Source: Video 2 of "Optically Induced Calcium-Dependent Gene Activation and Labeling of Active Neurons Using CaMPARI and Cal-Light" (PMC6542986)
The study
A protocol paper on using two light- and calcium-dependent tools, CaMPARI and Cal-Light, to mark active neurons in cell culture, in brain slices and in living mice.

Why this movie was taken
It belongs to the cell culture test of CaMPARI. Dissociated cortico-hippocampal neurons from newborn Wistar rats carry virally delivered CaMPARI2 (synapsin construct). The protein starts out green; it is designed to switch permanently to a red form when violet light and high calcium coincide, and either form dims briefly while calcium is high. The protocol adds gabazine (blocks inhibition), and in some cultures carbachol, to promote network activity; which drugs were used here is not stated. Wide-field epifluorescence, 20x objective, single panel, green and red channels merged. There are 60 frames, each taken just before a 5 s pulse of 395 nm light (about 5 min of light in total); the exact frame interval is not given. No scale bar or clock. The paper does not identify individual structures in the field.

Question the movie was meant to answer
Do the colour and brightness of the cells change over repeated violet light pulses, when, and does this differ between cells?

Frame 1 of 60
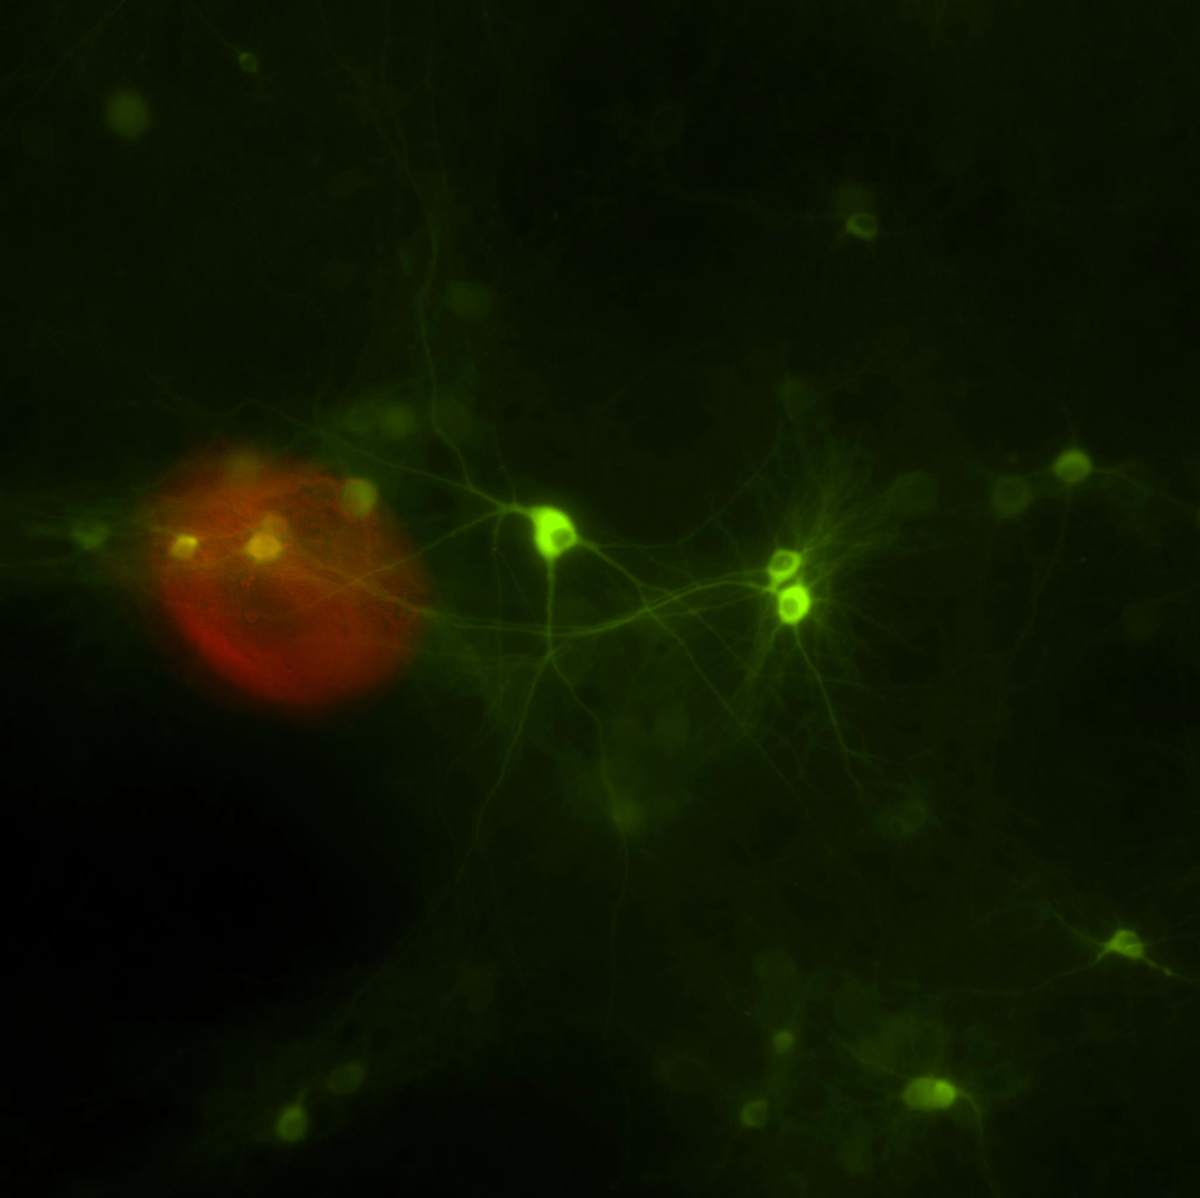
These are dissociated cortical and hippocampal neurons that have regrown dendrites and axons and can form synapses with one another. They express CaMPARI2, in which a calmodulin and its target peptide are fused to a photoconvertible fluorescent protein. When spikes open voltage-gated channels, calcium enters, binds calmodulin and briefly dims the protein. If violet light arrives while calcium is bound, the protein backbone breaks beside the chromophore and extends its conjugation for good, as in related Eos proteins [PMC10933604], so converted protein should accumulate as a record of activity during the light. The pulses will test which neurons convert, and how fast.

For now the neurons hold essentially unconverted sensor, as expected before any violet pulse. It fills the cytoplasm and processes of a multipolar neuron and of two touching somata, leaving their nuclei darker, which fits the nuclear export signal CaMPARI carries [PMC7235013]. Other somata are much fainter, probably through lower expression or lying out of focus, though resting calcium could contribute; one frame cannot separate these.

The large disc already emits in the converted-form channel before illumination and dwarfs any soma, so it is unlikely to be an active neuron; it may be autofluorescent material. The somata overlapping it take on its signal, so their mixed colour is not evidence of conversion.

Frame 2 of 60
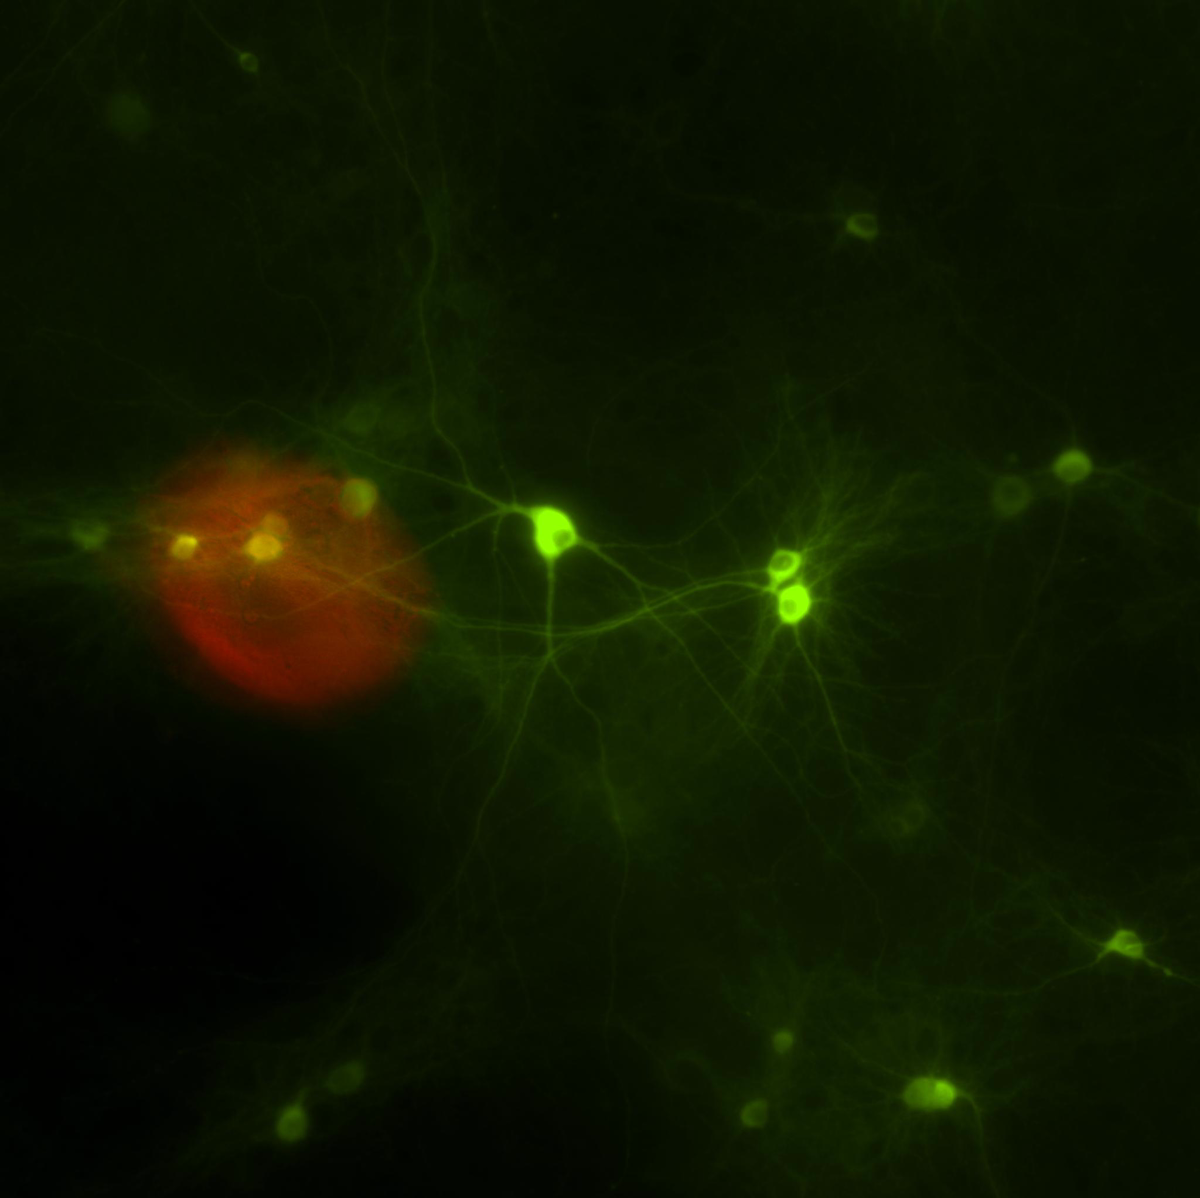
After the first pulse no neuron shows clear conversion: the multipolar cell, the touching pair and the small neurons still carry almost entirely unconverted sensor. One pulse has not met enough bound calcium to leave a visible converted pool. Their signal rises instead, by about 13–17% in bright and faint in-focus neurons alike. So uniform a gain points to the sensor or the illumination rather than to calcium, which would have to fall equally in every cell. Violet light may be returning dark-state chromophores to the emitting state, as it does in the related mEos4b [PMC10933604]; a second culture from the same study brightens similarly after its first pulse.

Several faint, blurred round cells have instead lost half or more of their local signal, including those above the disc and beside the multipolar neuron. No converted signal replaced it, so conversion alone does not explain the loss. These cells may hold easily bleached autofluorescence, or high calcium may be dimming their sensor; only recovery later would favour calcium. Low expression or defocus, which I suggested for all the faint somata, does not by itself explain this selective loss.

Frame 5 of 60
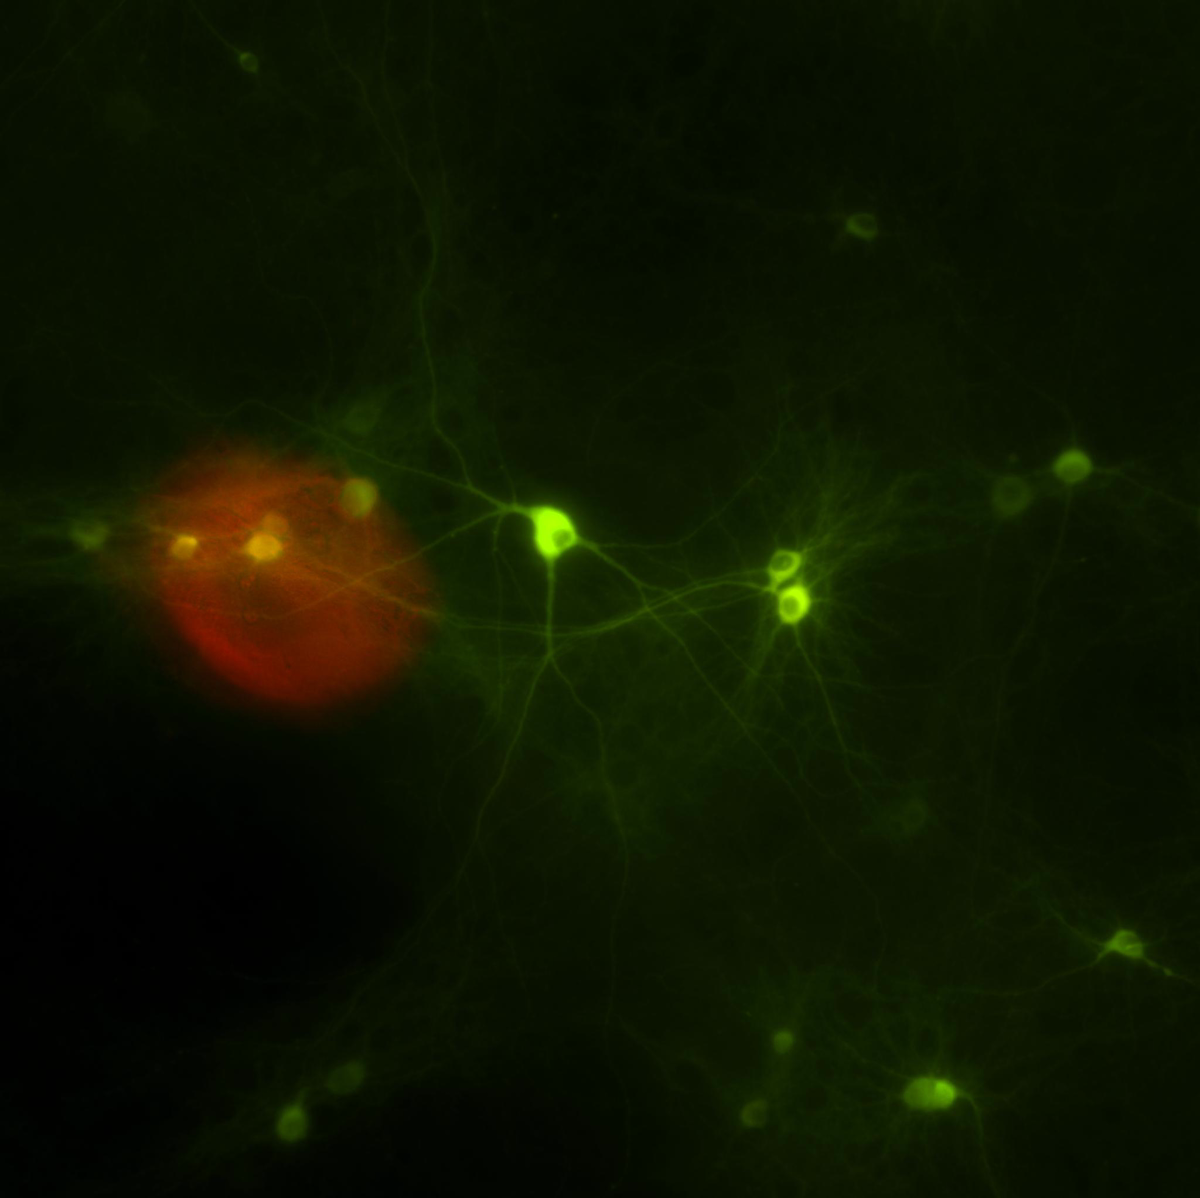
The touching pair, their bundle and fine processes, and scattered small neurons dim together in one abrupt step at frame 5, most likely because a shared calcium rise is dimming their sensor. Through frames 2–4 they stayed almost level, losing about 1% per pulse; now the pair's somata and the small neurons lose about 13–20% at once. The multipolar neuron and the neuron beyond the pair lose only a few percent, so a lamp fluctuation is unlikely. Bleaching would not usually wait for one pulse and pick out particular cells, but recovery has yet to show that the loss is reversible. Cells separated across the culture dimming in the same image suggests a network burst.

The pair's lower soma may be making its first converted protein, since its cytoplasm shifts slightly toward a mixed colour. The multipolar soma shows an equally faint shift without dimming. The overlap of the two displayed channels probably hides small converted pools, so conversion could have begun earlier.

The blurred round cell far above the disc fades almost completely over these pulses without recovering, which favours bleaching over transient calcium dimming there.

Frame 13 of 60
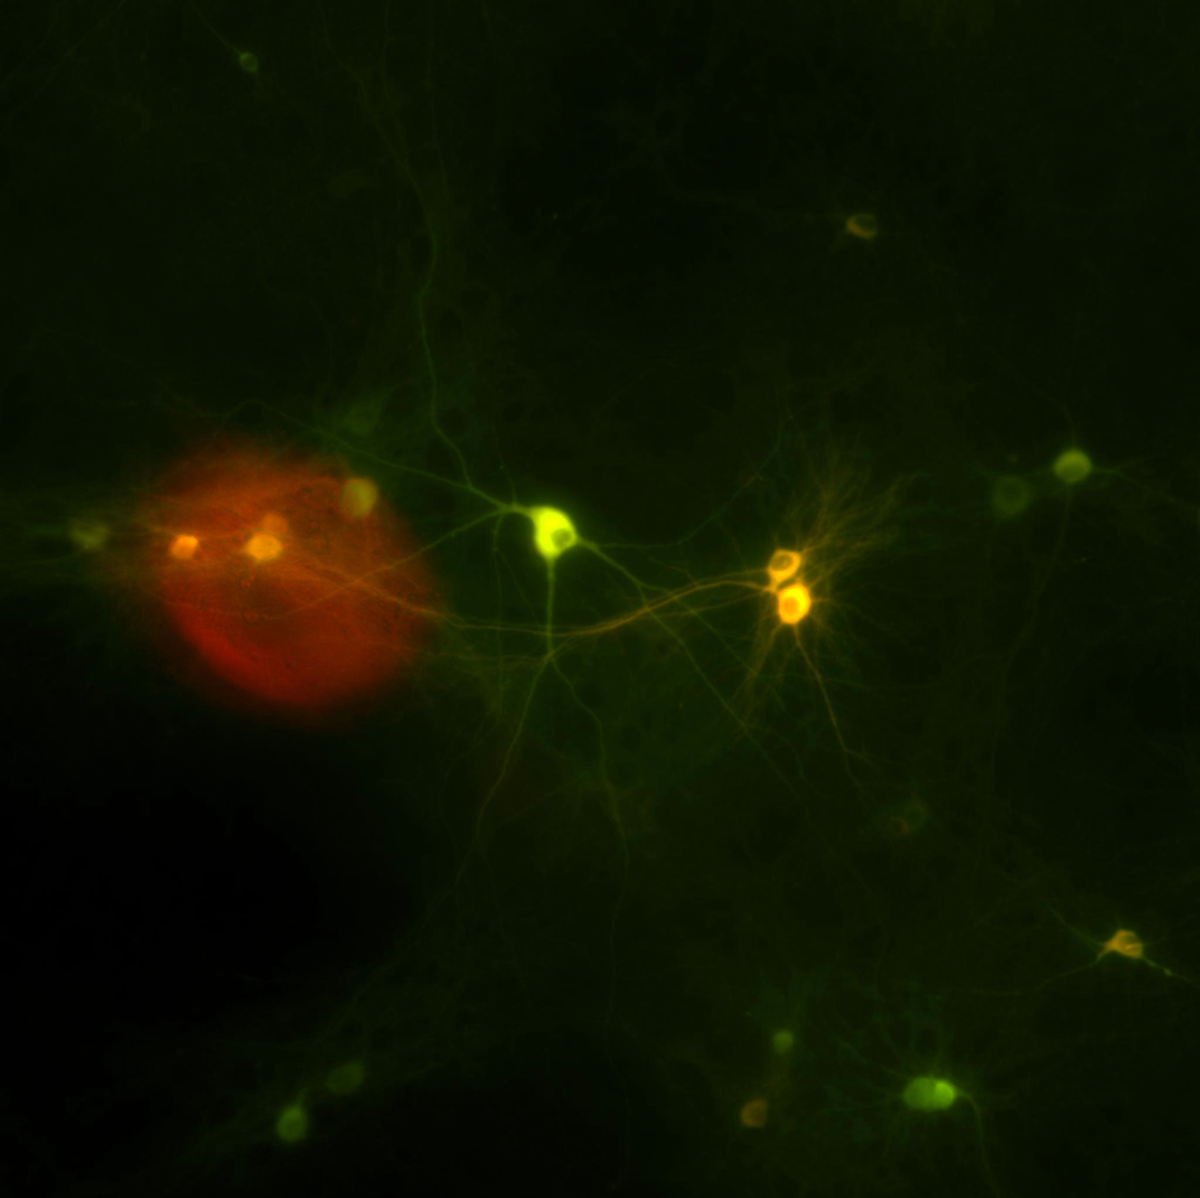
The early-responding neurons are now converting CaMPARI2, and they do so in steps tied to shared calcium rises. By frame 6 the touching pair and the small neurons regain most of the unconverted signal they had just lost, so much of that dimming was reversible, and the pair, their bundle and the small neurons return with a jump in converted signal. Each image precedes its violet pulse, so calcium seen high in one image was probably still high as the light arrived. Signal then holds nearly level until frame 9, when the pair, bundle, faint cell below them, separated small neurons and the outermost soma on the disc all dim together; at frame 10 they recover with a second jump. Each event leaves about 5–11% less unconverted sensor, against about 1% for a quiet pulse. Dimming in step across separated cells suggests recurring network bursts.

The multipolar neuron does not join these dips, yet its soma shifts smoothly toward converted signal from about frame 6, with its processes barely following. The neuron beyond the pair does the same more slowly, and the touching bodies near the culture's lower edge show no shift. Violet light alone is therefore not enough for rapid conversion, though differences in calcium handling could contribute.

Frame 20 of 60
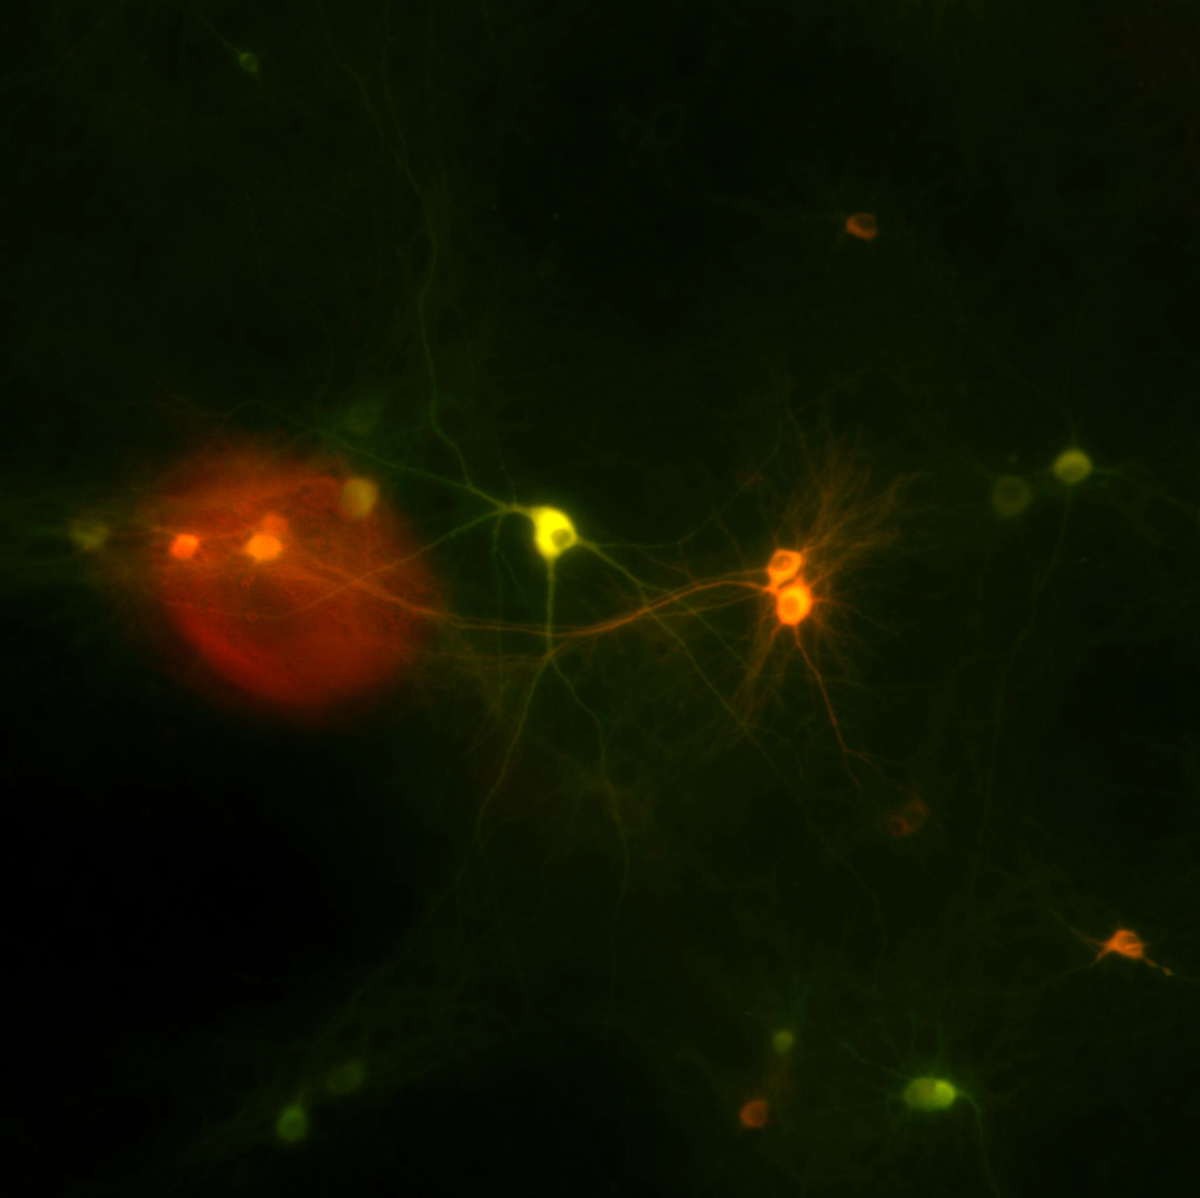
The active neurons are pushing more of their CaMPARI2 into the converted form, still in steps. The touching pair, their fine processes and the bundle become dominated by converted signal, as do several scattered small neurons, and the faint cell below the pair now joins them.

At frame 14 the pair, bundle and small neurons lose converted signal and regain it by the next frame; a weaker shared dip follows at frame 19. Conversion cannot reverse, so calcium is probably dimming the converted form, and the steady disc and multipolar neuron argue against a lamp fluctuation. At frame 14 the unconverted signal dips little, perhaps because the channels were exposed in sequence and the transient caught only one. Between frames 16 and 17 these cells lose 10–19% of their unconverted sensor with no dip to announce it, so a burst probably began and ended between images.

The multipolar neuron and the neuron beyond the pair keep converting smoothly, and the touching bodies near the lower edge start to shift. Purified CaMPARI2 without calcium converts roughly 100 times more slowly than when calcium-saturated [PMC6202339], so the smooth conversion probably needs some bound calcium, from resting levels or weak steady activity. The difference between cells is of rate, not all-or-none.

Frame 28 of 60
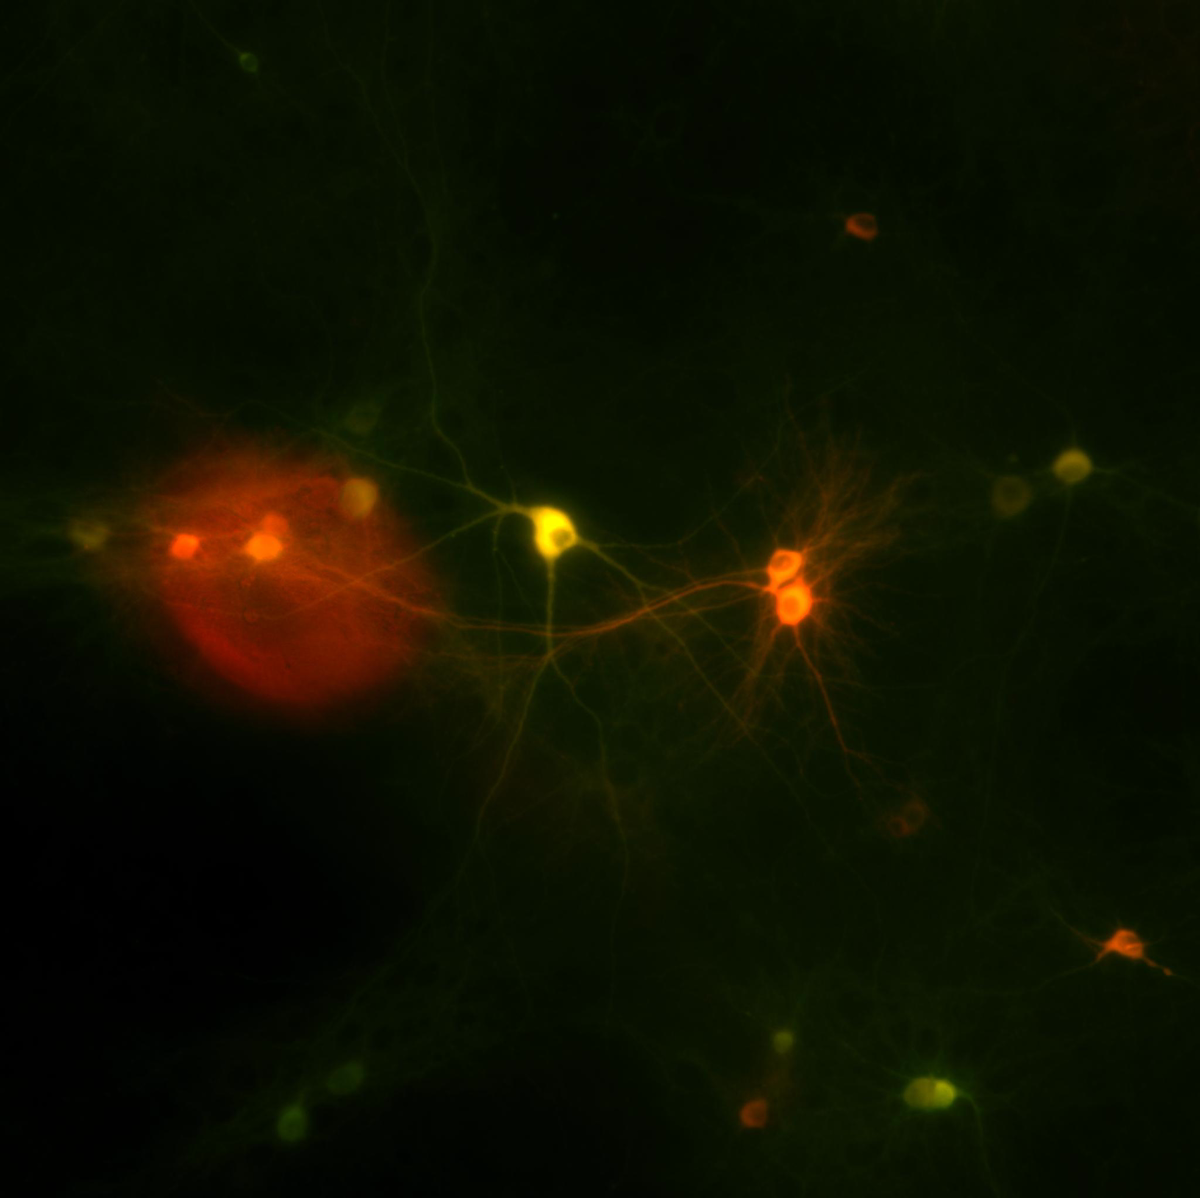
In the early converters the converted signal is levelling off: the touching pair, their bundle and the distant small neurons gain only a few percent of converted signal. Their sensor is not exhausted, since roughly half of the unconverted signal of frame 2 remains. Bleaching or incomplete conversion may be limiting the gain, and near-saturated display of the pair's somata can hide part of it.

These cells still seem to be firing. The pair, bundle, faint cell and separated small neurons lose converted signal together at frame 23 and again, somewhat more weakly, at frame 25, recovering after each; a slight dip follows at frame 27. The multipolar neuron stays bright. The touching bodies near the lower edge dip by only a few percent in the same images, so they may take part weakly. This supports recurring network bursts that cells join to different degrees.

The multipolar neuron continues its smooth conversion, its soma and processes now carrying a more mixed signal, and the touching bodies also shift. By contrast, the two somata below the disc's side of the field fade without visible converted signal, so bleaching probably outweighs conversion there.

